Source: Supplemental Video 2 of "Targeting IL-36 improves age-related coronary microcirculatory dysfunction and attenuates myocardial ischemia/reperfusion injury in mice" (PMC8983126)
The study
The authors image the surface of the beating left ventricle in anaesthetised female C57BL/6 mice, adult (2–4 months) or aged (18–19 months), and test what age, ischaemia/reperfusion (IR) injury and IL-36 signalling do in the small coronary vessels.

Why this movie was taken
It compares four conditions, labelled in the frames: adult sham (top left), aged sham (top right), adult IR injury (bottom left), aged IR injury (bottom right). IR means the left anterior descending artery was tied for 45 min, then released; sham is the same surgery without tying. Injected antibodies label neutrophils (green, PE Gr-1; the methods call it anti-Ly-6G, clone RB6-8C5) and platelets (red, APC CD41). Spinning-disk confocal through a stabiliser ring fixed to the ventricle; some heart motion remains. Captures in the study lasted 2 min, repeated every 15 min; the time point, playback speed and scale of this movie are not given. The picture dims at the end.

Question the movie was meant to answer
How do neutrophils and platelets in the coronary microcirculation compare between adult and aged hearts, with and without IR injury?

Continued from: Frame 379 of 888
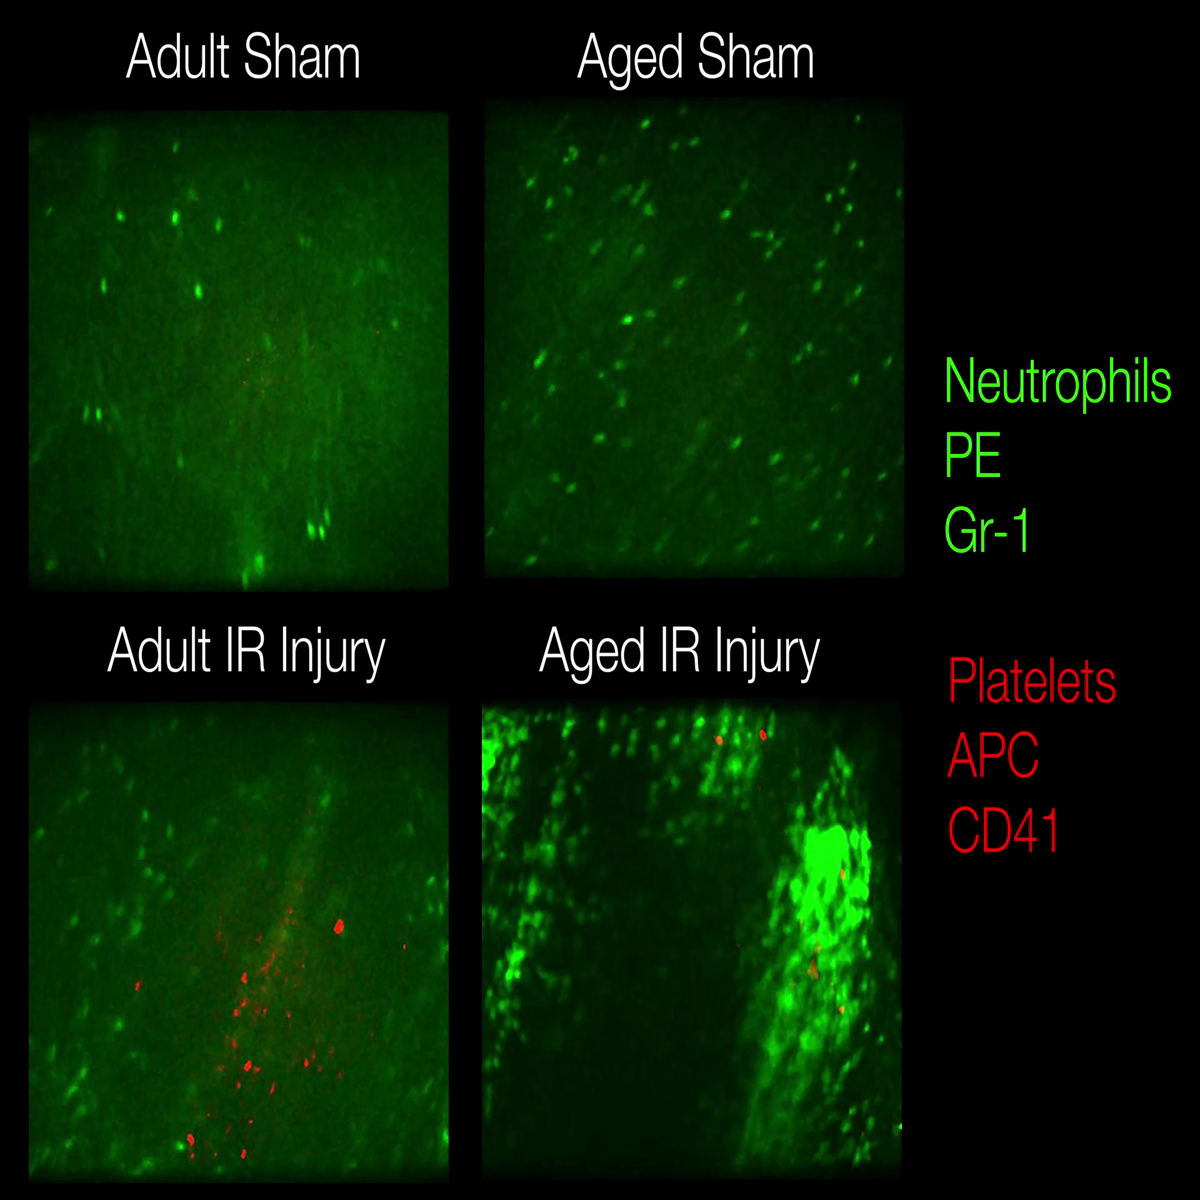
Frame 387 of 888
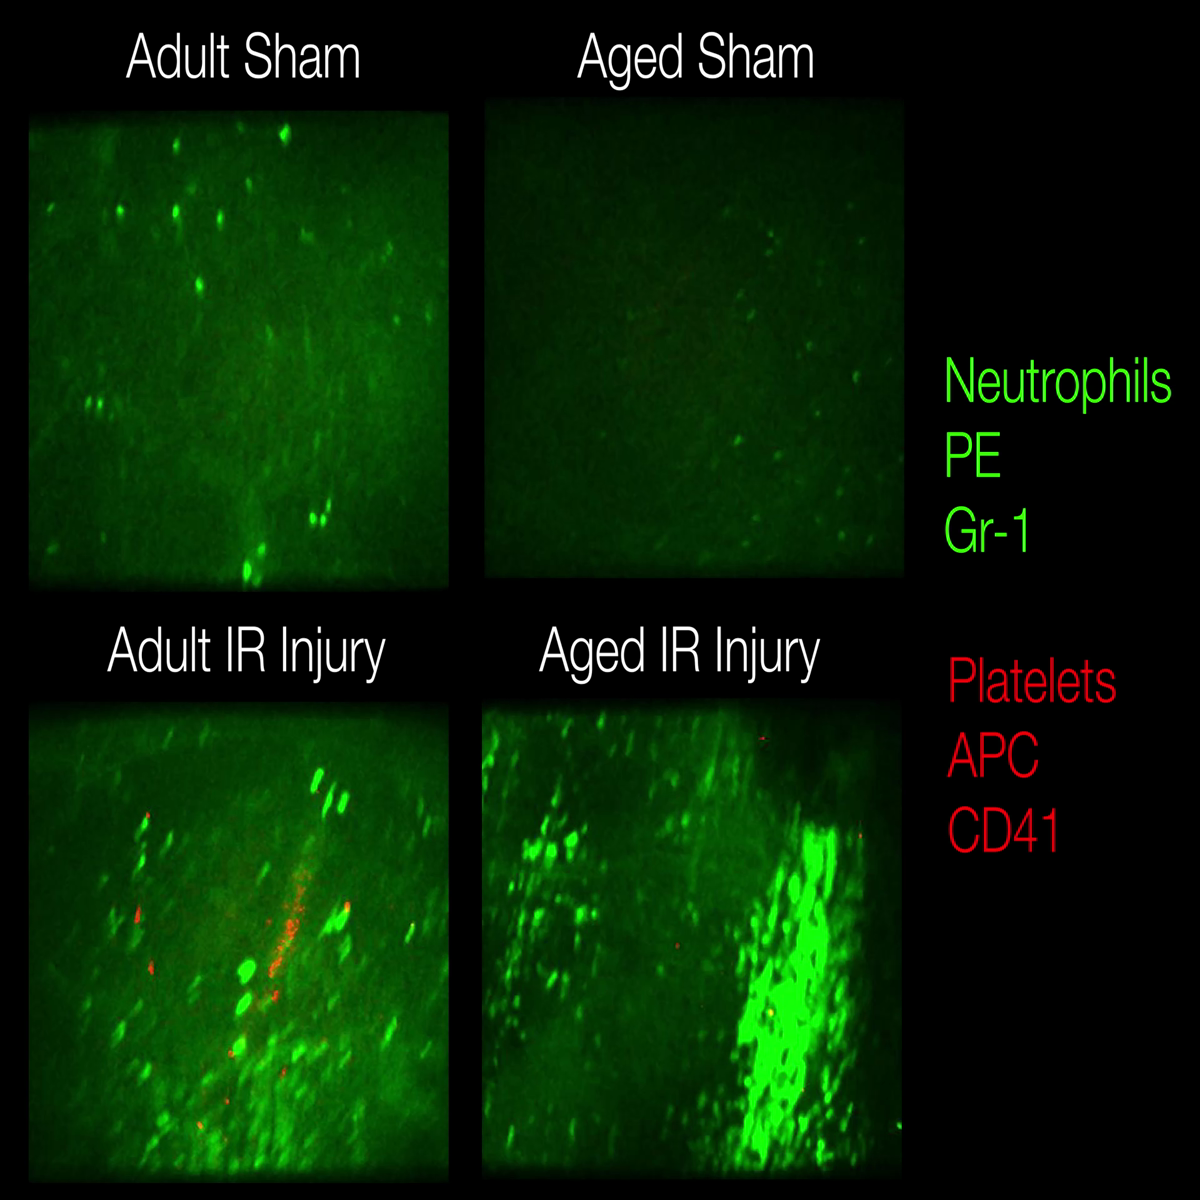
Neutrophils in the aged IR heart remain lodged: as the heart moves, the same few cell patterns recur almost cell for cell, so the view is changing, not cell traffic. The CD41-positive platelets beside the band fill in and vanish within a few frames, too fast and reversible for deposition, so they are probably existing aggregates caught at one moment of the heart's motion. One platelet spot stays inside the band, possibly a platelet deposit among the neutrophils. The band's upper end now resolves into columns of tightly packed cells, as in parallel capillaries.

In the adult IR heart, several large neutrophils beside the platelet track return to the same sites, suggesting adhesion along that vessel. The bright platelet spot keeps its site too. Its meeting with a neutrophil adds nothing on binding, because the platelet views are repeats laid over new neutrophil views.

The adult sham's neutrophils vanish and return in place. The aged sham's fade with its background, probably through loss of focus, so this momentary reversal is not evidence of clearance.

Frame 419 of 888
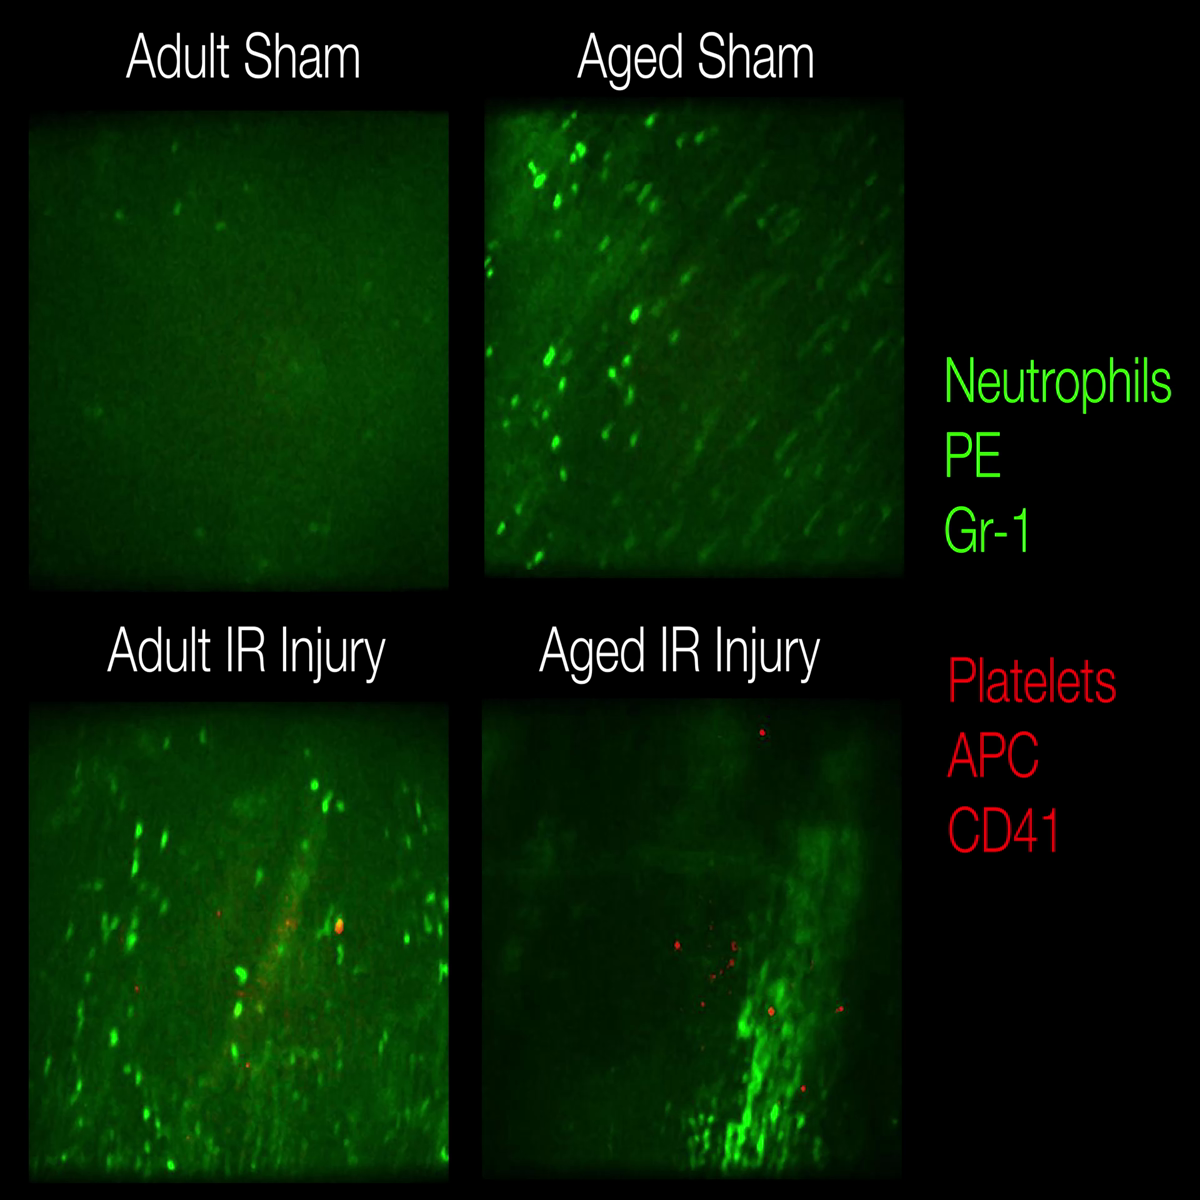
Platelets and neutrophils in the aged IR heart remain lodged. The neutrophil band and opposite group return in place until the opposite group and the band's upper part sink from view together, leaving only the lower band sharp, too abruptly for clearance. One CD41-positive spot stays at its site within the band, so that platelet deposit is probably retained, whether or not it binds neutrophils. Platelets also briefly spread beside the band while its neutrophils were sharp. Since the platelet views do not follow the neutrophil views, the two labels were probably captured at different moments of the heartbeat, and their overlap or separation cannot be read as contact.

In the adult IR heart, the bright platelet spot stays at its site while the platelet track fades. Its repeated overlap with a neutrophil is not evidence of an aggregate, because these platelet views repeat earlier ones.

Aged sham neutrophils return in abundance, with fainter ones elongated in one shared direction, as in parallel capillaries, though motion could stretch them. The adult sham's fade in place. This supports age-related retention, but the opposite contrast at the start of the interval shows how strongly focus affects counts.

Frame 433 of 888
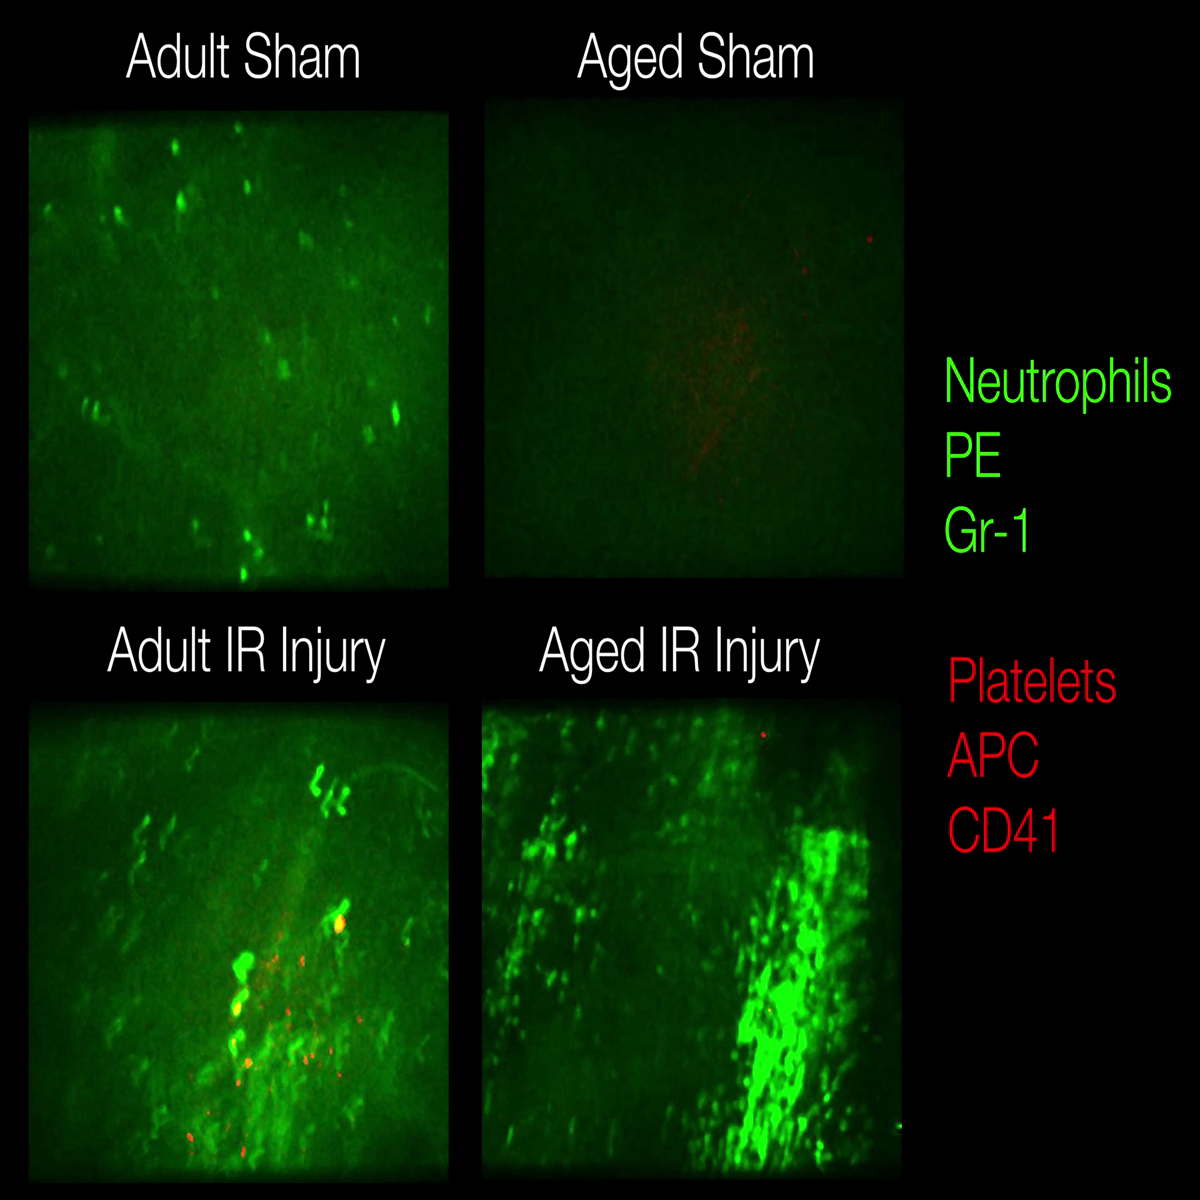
Retained cells in both injured hearts stay at their sites. In the aged IR heart, the neutrophil band and opposite group return together and persist, dimming once. Beside the band, a few CD41-positive spots reappear in almost their earlier arrangement while the neutrophils are sharp, so these platelets are probably lodged in vessels there, and their disappearances reflect sampling rather than embolisation.

In the adult IR heart, the row of neutrophils along the track and the bright platelet spot keep their sites. CD41 signal now overlaps that row, but these platelet views are repeats paired with other neutrophil views, so the overlap does not show platelet–neutrophil aggregates. The neutrophils' shared hooked shape is motion blur.

The adult sham's neutrophils return at familiar sites and number about thirty, a substantial baseline. The aged sham's vanish along with the tissue background, so they were not cleared; the faint CD41 line left behind may be platelets in a vessel or merely background.

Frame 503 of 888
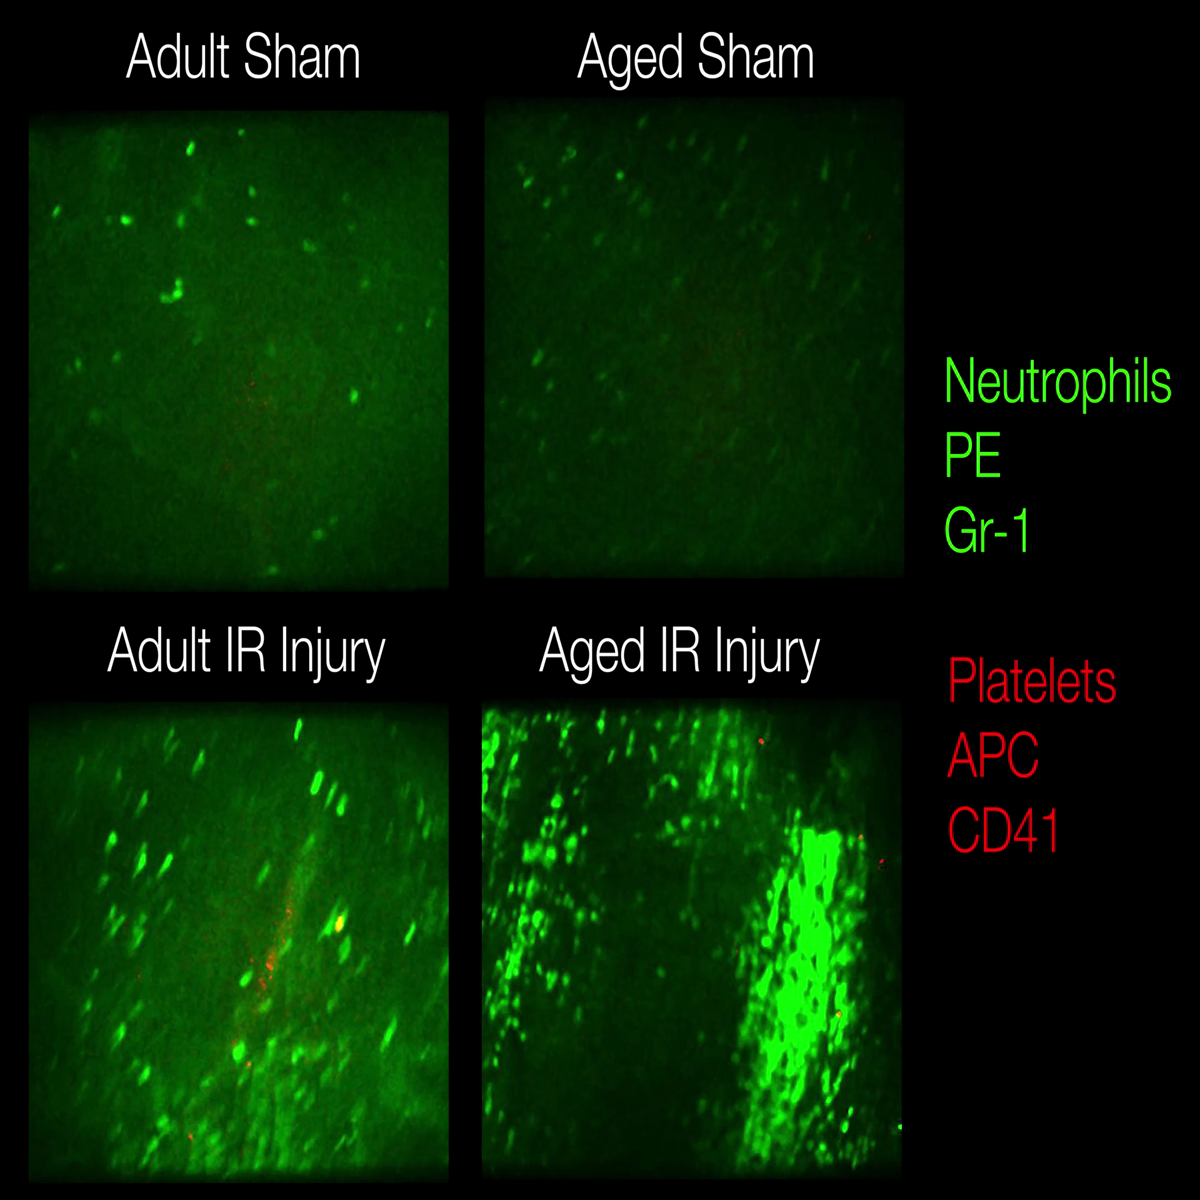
Neutrophils in the aged IR heart remain lodged: the band and opposite group return in place, and the band now resolves along its length into close-packed cells with narrow unlabelled gaps, probably cell-filled capillaries between cardiomyocytes. CD41-positive platelets appear within the band and the smaller upper neutrophil group, then mostly vanish while the neutrophils stay, so changing depth or timing is likelier than clot formation and clearance. One platelet spot remains in the band.

In the adult IR heart, the bright platelet spot and the neutrophils along the track keep their sites throughout. CD41 overlap on them comes and goes only because repeated platelet views fall on different neutrophil views, so no pair here is better evidence of adhesion than another. At about frame 498 this heart's recording starts again from its beginning.

Aged sham neutrophils reappear on one side, then the other, then dimly throughout, consistent with tissue tilting through focus. The faint CD41 line has gone, giving little support for platelet deposition. Most adult sham neutrophils keep their sites, including a bright close group at a site occupied since early on.

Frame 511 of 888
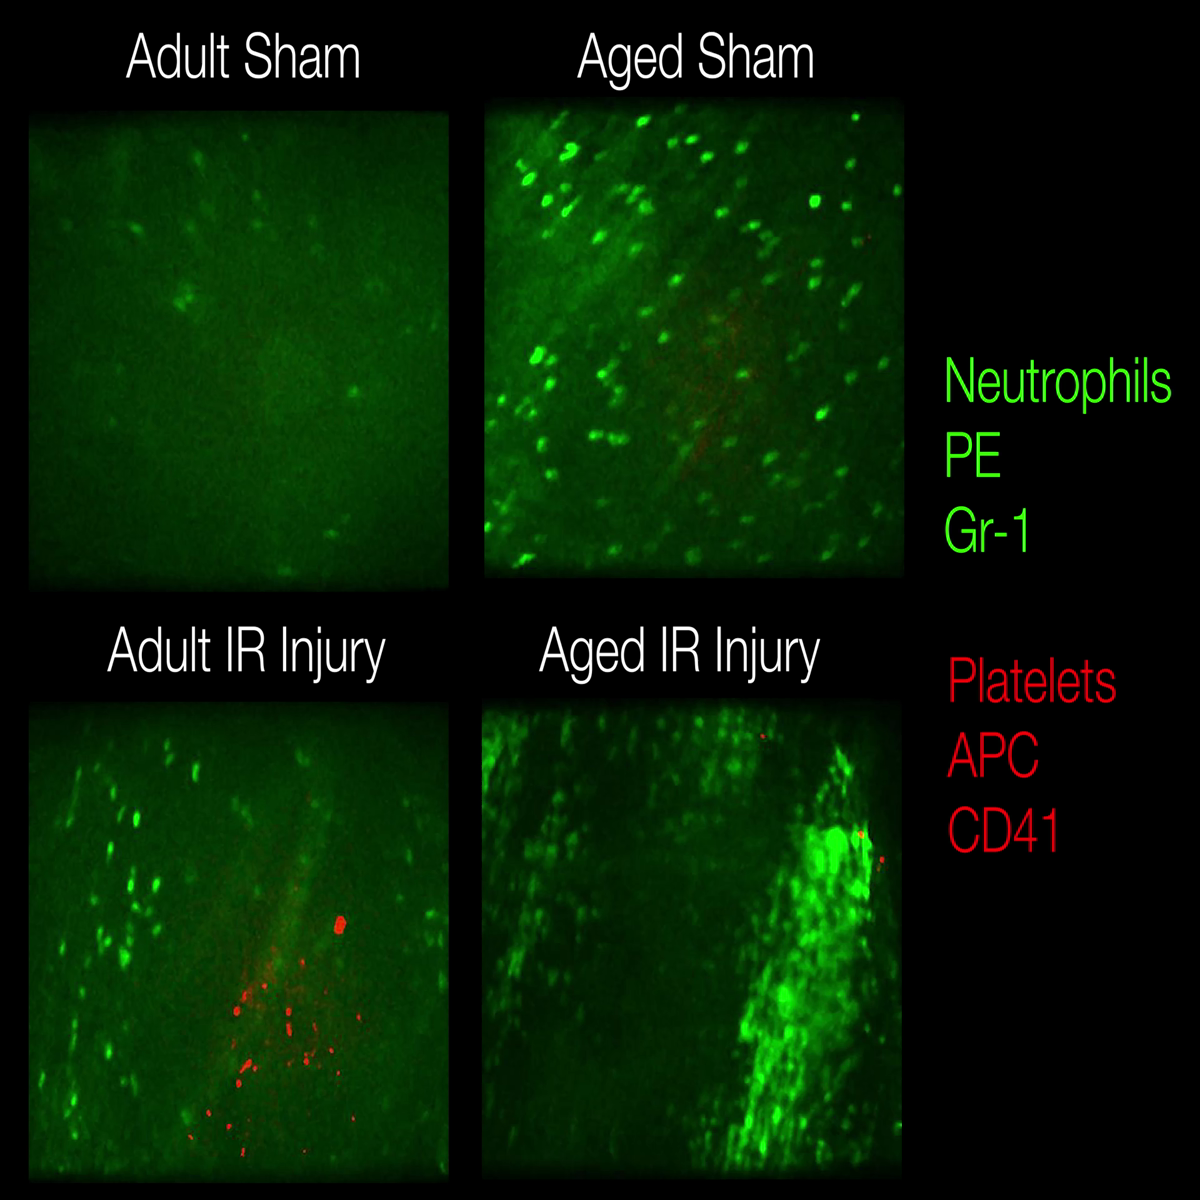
Platelets in the aged IR heart flare within the neutrophil band and upper group, then vanish, leaving only slight signal beside the band. The neutrophils meanwhile alternate between two familiar views, so the heart's motion explains this better than clotting and clearance. The fixed platelet pair persists near the upper group.

In the adult IR heart the neutrophils along the track fade as discrete platelet spots show around its lower part, and the bright platelet spot stands without its neutrophil. This is the start of the same recording running again, seen first as the movie faded in, so it brings no new cells and no new test of binding. What it does confirm is that the platelet deposits and the neutrophils are separately retained.

Aged sham neutrophils return in their dozens. The adult sham recording also restarts, at about frame 506, and its cells, including the close group, are then dim; an apparent change there between the two ends of this interval is not biological. The aged sham's faint CD41 haze also returns, but without discrete spots it is weak evidence of platelet deposition.

